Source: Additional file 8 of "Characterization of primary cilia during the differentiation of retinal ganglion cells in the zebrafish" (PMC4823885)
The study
The authors follow primary cilia in the developing retina of zebrafish embryos and use morpholinos (MOs) against elipsa and ift88, two genes needed to build and maintain cilia, to test what cilia do as retinal ganglion cells (RGCs) form.

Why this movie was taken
It is one of a set of blastula-stage transplants between MO-injected and untreated embryos. Here donor cells come from an atoh7:gap-RFP embryo injected with elipsa-SP/ift88-SP MOs (5 ng each); the host is an uninjected atoh7:gap-GFP embryo. Both reporters are membrane-targeted and driven by atoh7, which is active in progenitors in their last cell cycle and in RGC neuroblasts, and also marks some other retinal cell types. Panels: left, donor RFP; middle, host GFP; right, merge (RFP magenta, GFP green). Live confocal stacks, shown as 3D projections, start at about 30 hours post-fertilization; the clock is hours:minutes and runs from 00:00 to 13:00. No scale bar is visible in the frames supplied.

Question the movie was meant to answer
How do cilia-impaired donor cells behave over time in an untreated retina, compared with the host cells around them?

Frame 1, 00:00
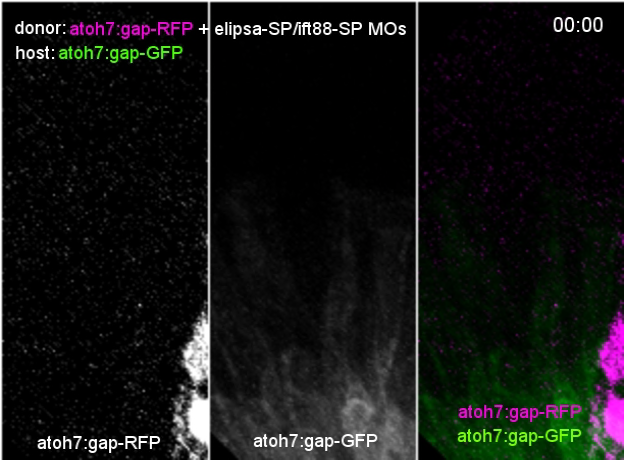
This is the retinal neuroepithelium at about 30 hours, when progenitors leave the cell cycle and the first neurons, the RGCs, form. From other work, progenitors span the tissue from the apical surface, by the pigment epithelium, to the basal surface, by the lens, and divide apically. Newborn RGCs keep both attachments while the soma moves basally, then extend an axon from the basal side and withdraw the apical process. Primary cilia on these cells may relay signals such as Hedgehog and could influence when cells differentiate or how they polarise. Placing cilia-impaired donor cells among untreated host cells tests whether they need their own cilia, although neighbours may also rescue them through secreted signals.

The host retina has begun switching on atoh7: gap-GFP faintly outlines slender, radially aligned cells, with stronger signal where they converge, probably basally, and one rounded cell profile there. Most of the field lacks clear signal, so many cells probably have not yet reached the atoh7 stage. Donor gap-RFP is confined to a cluster at the edge of the field, too saturated to show cell shape; the scattered specks are detector noise. Donor cells elsewhere would be invisible until they express atoh7, so a missing signal does not yet mean delayed differentiation.

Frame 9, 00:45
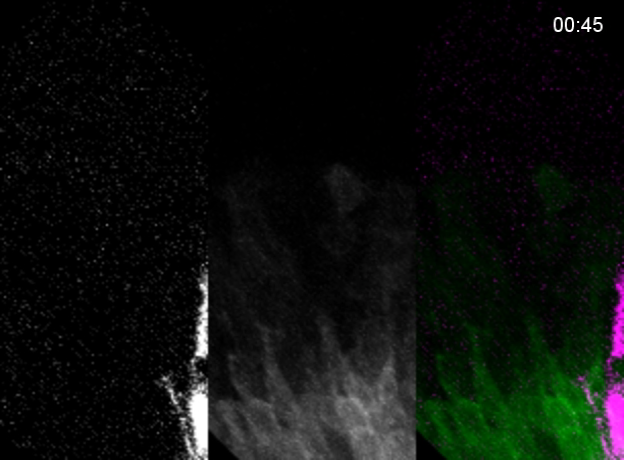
Host atoh7-positive cells are probably at two stages of the same program. One host soma, elongated at mid-depth at the start, shifts toward the apical margin and is broader and wedge-shaped there by 00:45. This fits interkinetic nuclear migration, in which the nucleus is carried apically before a progenitor divides, here possibly for the last time. No division is visible yet.

Basally, gap-GFP strengthens, and more cell bodies stand out with tapered processes pointing apically. That is the expected shape of newborn RGCs still holding an apical process. The gain probably reflects reporter accumulating and somata arriving, though drift of the tissue through the imaged volume could contribute.

Among the donor cells, a thin, forked process reaches into host territory at 00:30. By 00:45 its outer branch is gone and an unbranched shaft remains, reaching about half as far. It probably retracted in part, although the branch may have left the volume. If so, cilia-impaired cells can still make dynamic protrusions, but its parent cell and identity are unclear.

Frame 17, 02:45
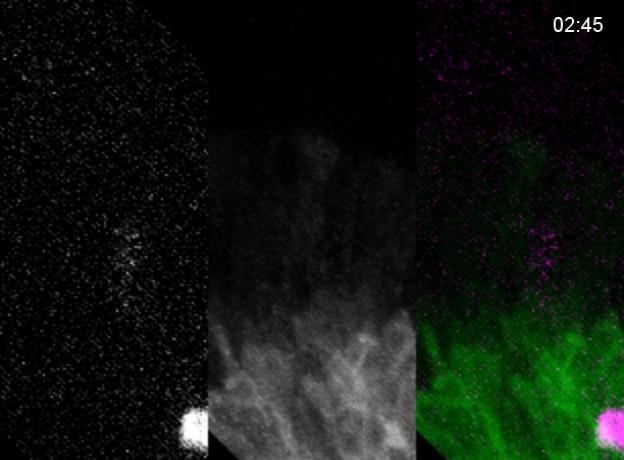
The host is building its first neuronal layer. Basal atoh7-positive cells brighten and pack into a thicker-looking band of outlined somata, with fewer slender apical processes standing clear of it. Reporter build-up and newly arrived RGC neuroblasts probably both contribute, but the apical margin makes more than half of the same shift, so tissue growth or drift explains most of the apparent thickening. The host cell at that margin stays there without a visible division; its signal holds while cells around it switch on, so it merely stands out less.

A cilia-impaired donor cell probably now enters the atoh7 program: faint gap-RFP rises above the noise at mid-depth around 02:15–02:30 and forms a radially elongated patch by 02:45. Nearby host cells were labelled earlier, but one cell cannot establish a delay.

The bright donor cluster sends out branches again at 01:00, loses its apical extension by 01:45, makes a hooked protrusion at 02:00 and is compact and rounded by 02:45. It may be withdrawing processes, as a differentiating neuron would, or rounding up to die; drift out of view is also possible.

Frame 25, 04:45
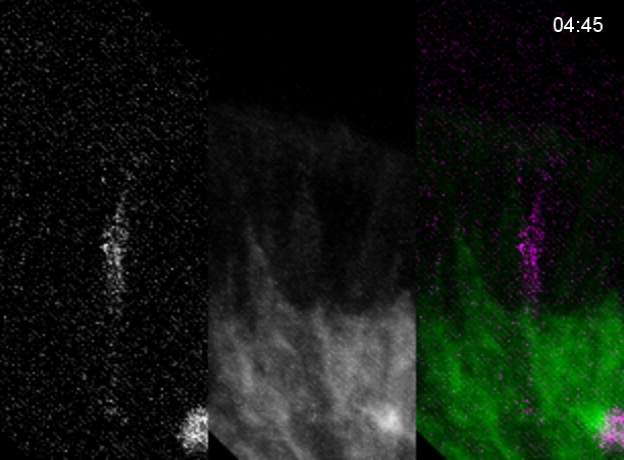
The cilia-impaired donor cell at mid-depth has clearly switched on atoh7 and shows the bipolar shape of a retinal neuroepithelial cell. Its gap-RFP strengthens gradually, filling out a spindle-shaped soma. By 04:30 a thin apical process reaches toward the apical margin, and a fainter basal one runs into the host RGC layer. These processes were probably there already and became visible as membrane reporter accumulated, though new growth is possible. So impaired cilia have not prevented atoh7 expression or apicobasal alignment in this cell. Its soma stays apical to the host layer, without clear net basal movement; it could be a late RGC neuroblast or a progenitor before its last division.

Host somata form a denser basal band with a sharper apical border, while a few tapered host cells still extend apically, so RGC production is probably continuing.

The rounded donor cluster dims and regrows no processes, which favours degeneration over differentiation, though drift remains possible. General bleaching is less likely, since the other donor cell brightens. A host spot beside it intensifies; whether the two interact is unclear.

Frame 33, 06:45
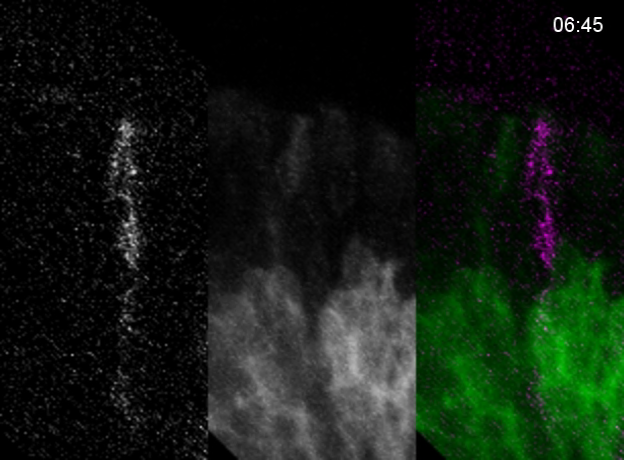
The host atoh7-positive cells again show both stages of the program. A slender host cell moves apically, is compact at the margin by 06:00, rounds into an oval lying along the margin at 06:15 and is slender and radial again by 06:30. Such brief rounding after apical nuclear migration fits mitosis, although two daughters are not resolved. In the RGC layer, tapered apical extensions shorten and a thin process on the other side of the donor cell is gone by 06:30, as expected when RGCs withdraw their apical attachments.

The donor gap-RFP column separates into two swellings by 05:15–05:30. The apical one roughly halves its distance to the margin by 06:45, more than tissue drift explains, as expected of a soma carried apically; the deeper one lags behind. These may be two daughters, or a second donor cell switching on atoh7; one cell with a shifted soma is less likely. A basal process persists along a cleft in the host RGC layer, so impaired cilia have not prevented apicobasal attachment.

The rounded donor cluster slides out of view, so drift contributes to its loss and the earlier case for degeneration weakens.

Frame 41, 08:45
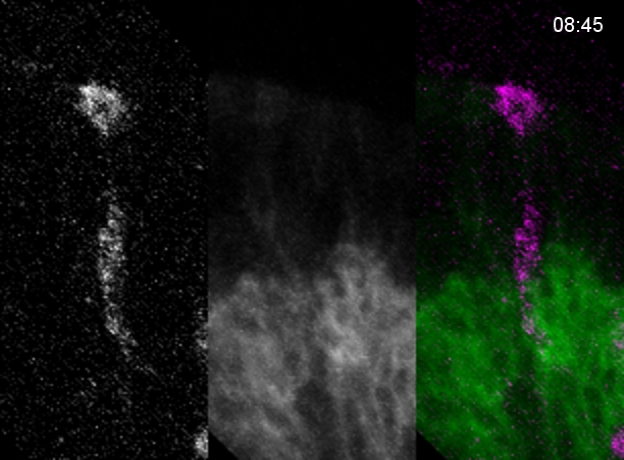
The two swellings of the donor column part into two cells at 07:30, joined only by a thin process, ruling out a single cell with a shifted soma. At that moment the apical one rounds up at the margin. It is oval again by 07:45, broadens at 08:00 and by 08:45 is wedge-shaped, its gap-RFP outlining an unlabelled interior that is probably the nucleus. Such brief rounding resembles the host cell's at 06:15, so mitosis remains possible. Overlapping daughters could pass for one cell: in the study's control-MO transplant, a donor cell rounds at the margin in a similar way and two bodies part only about three hours later. In other work, atoh7 progenitors often produce one RGC and a sister that may become a photoreceptor precursor; this pair could fit that pattern, but no parental division was resolved.

The deeper cell shifts basally by about one soma length, mostly between 07:15 and 07:45, against the tissue's apical drift, until its body straddles the host RGC layer's apical border and its process tapers into that layer. This resembles RGC translocation despite impaired cilia. Its apical process is too faint to tell withdrawal from weak signal.

Host RGC somata become more distinct, and one tapered apical extension, sharpest at 07:45, shortens. Donor signal also appears basally at the field edge, source unknown.

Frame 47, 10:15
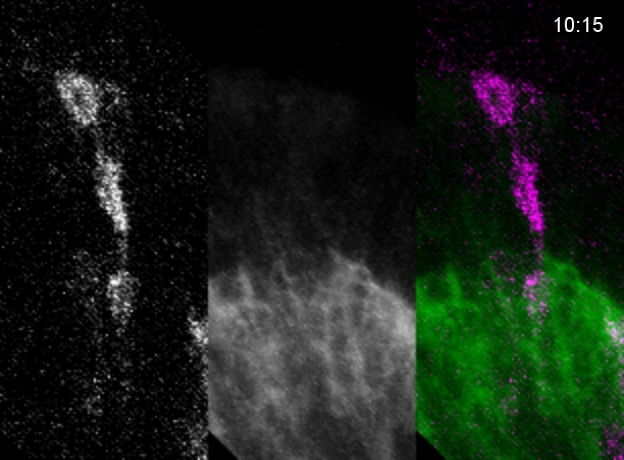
The deeper donor body now separates into two parts. Its main soma shifts apically, mostly between 09:15 and 09:45, while the apical donor cell and the RGC border barely move, so tissue drift cannot explain the widening gap. A swelling stays just inside the host layer's apical border, about where the body lay at 08:00, distinct from 09:30 and joined to the soma by a thin bridge. A faint process continues basally from it. Either one cell moved its soma and left a neurite expansion behind, or two overlapping donor cells have parted. The reading of RGC translocation weakens for the soma that moved, but could still hold for the swelling.

By 10:00 the soma is compact and oval at mid-depth, then elongates again by 10:15, with no visible division. It could be a progenitor moving toward mitosis or a non-RGC atoh7 descendant, such as a future inner nuclear layer cell. Faint donor signal beside the swelling could be another cell switching on atoh7.

The apical donor cell becomes oval at the margin, and a fainter patch appears beside it by 10:15, either a neighbour or a sister. A photoreceptor precursor remains plausible. Host RGCs pack into a more continuous layer as the cleft disappears and tapered extensions shorten, consistent with apical detachment.

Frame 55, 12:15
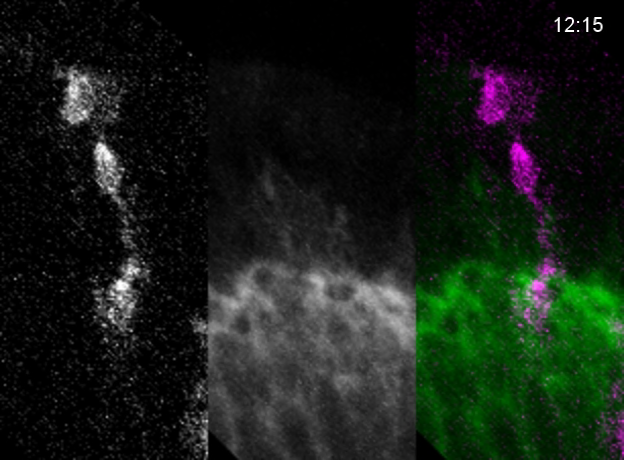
The deeper cilia-impaired donor cell now looks less like a progenitor heading for mitosis and more like a differentiating inner retinal neuron. Its soma moves apically until about 11:15, then stops short of the apical margin as a compact oval, while the basal swelling stays just inside the host RGC layer, so the process between them lengthens. In other work, young horizontal cells migrate back apically by about 21 µm whereas amacrine somata hardly do [PMC4529032]. If soma and swelling are one cell, this climb suits a horizontal cell better than an amacrine, although its bipolar shape does not match their multipolar phase.

A faint process runs basally from the swelling, clearest at 11:15–11:45. By 12:00 the swelling is lobed on the side where a fainter donor patch had lain, so that patch may have joined or brightened rather than an arbor spreading. A second donor cell there, possibly an RGC, is as likely as an inner plexiform arbor.

The apical donor cell alternates between rounded (11:15, 11:45) and wedge-shaped (11:30), is irregular at 12:00, then compacts beside its fainter neighbour. Because that signal was already there at 10:15, a neighbouring cell is as plausible as division.

The host RGC layer gains a smoother apical border, and gap-GFP concentrates in a band just inside it, probably where RGC dendrites begin the inner plexiform layer. Fine gap-GFP strands just apical to it may belong to later-born atoh7 cells.

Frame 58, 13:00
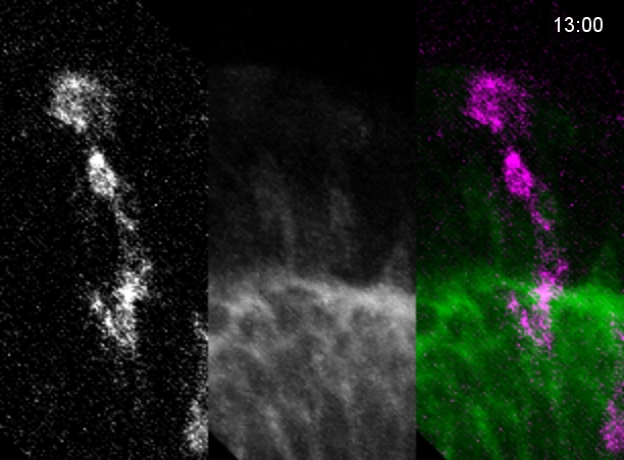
The cilia-impaired donor cells end the movie polarised and apparently differentiating, with no division resolved. The deeper cell's soma stays at mid-depth, and its small basal shift matches that of the host RGC layer, so it is probably drift. A fine apical process shows clearly at 12:45 and is hard to see by 13:00. It was also clear at 12:00 and faint at 12:15–12:30, so it comes in and out of detection and this is not evidence of withdrawal.

The basal swelling changes shape every 15 minutes, and by 13:00 two limbs flank a dim interior inside the host RGC layer. Its upper part crosses the bright host band that is probably nascent inner plexiform layer, while the rest extends deeper among RGC somata. An arbor alone fits this less well than a second donor cell, possibly an RGC with soma and early dendrites; motile neurites of the deeper cell could also look like this.

The apical cell becomes broader and rounded with a basal point, merging with its faint neighbour, so its fate stays open. Host RGCs keep their smooth border, with faint atoh7-positive columns apical to it. Impaired cilia, if knockdown held, did not block atoh7 expression or apicobasal organisation here, but few cells cannot exclude delay.

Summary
The zebrafish retina builds its first neuronal layer as progenitors switch on atoh7 and newborn RGCs settle basally and release their apical attachments. At 00:00 host gap-GFP faintly outlines slender radial cells. By 02:45 a basal band of somata has brightened, through reporter build-up and cell arrival, although most of its apparent thickening is tissue drift. A host cell rounds briefly at the apical margin at 06:15, as in mitosis. Tapered apical extensions dwindle, and by 12:15–13:00 the host RGC layer has a smooth apical border.

A saturated donor cluster, branched until about 02:00, rounds up and later drifts out of view. Another donor cell turns on gap-RFP around 02:15–02:45 and becomes a bipolar column by 04:45. The column shows two swellings by 05:15–05:30 and parts into two cells at 07:30, when the apical one rounds briefly at the margin; no division is resolved. The deeper body reaches the RGC layer by 08:00. After 09:15 its soma climbs and stops at mid-depth around 11:15, linked by a thin process to a swelling just inside the RGC layer that becomes lobed by 13:00.

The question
The movie answers this partly. Donor cells, if knockdown held, express atoh7 and align along the apicobasal axis (04:45, 06:45). They occupy different depths and form changing processes in an untreated retina (10:15, 13:00), so impaired cilia did not block these steps. In the study's control-MO transplant (Additional file 6), donor cells likewise end at the margin, near the RGC layer's apical border and within the layer, so the overall pattern is similar.

The central column appears after host labelling begins (00:00 versus 02:15–02:45), whereas the control movie already shows a donor RGC at 00:00; but the edge cluster here was bright at 00:00 too. Different reporters and few donor cells therefore leave a delay untested. A donor RGC is possible within the host layer at 13:00 but unproven. A faint process runs basally from the swelling, clearest at 11:15–11:45; the basal surface, where axons run and where the control shows one, is not recognisable here, so an axon can be neither shown nor excluded. Cilia are not imaged, and subtle defects and rescue by host cells cannot be separated.

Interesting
First, a deeper donor soma seems to move basally, then apically (07:15–11:15), while its apical neighbour barely moves during the return. In other work, horizontal cells turn back apically whereas amacrine somata hardly do [PMC4529032], and mouse photoreceptor nuclei shuttle both ways [PMC8356022]. I am confident that a soma climbs after 09:15, but less so that it is the one that went down, because two overlapping donor cells may have parted. Tracking with nuclear and crx or ptf1a reporters would test this.

Second, donor cells share one column but settle at different depths, possibly as sisters. Confidence is low, because a neighbour switching on atoh7 later would look the same. In the control, two bodies part about three hours after a donor cell rounds apically, so an unseen division is not evidence against one. Sparse photoconversion before atoh7 onset would reveal lineage.

Third, host gap-GFP concentrates just inside the RGC layer's apical border from about 10:15, strongly by 11:15, and the lobed donor structure crosses it. A similar band forms in the control, which supports nascent inner plexiform layer with RGC dendrites. I am confident of the band, fairly confident of its identity, and unsure whether the donor structure is an arbor or a second cell. Single-cell labelling with synaptic markers, imaged to 60 hours, would tell.

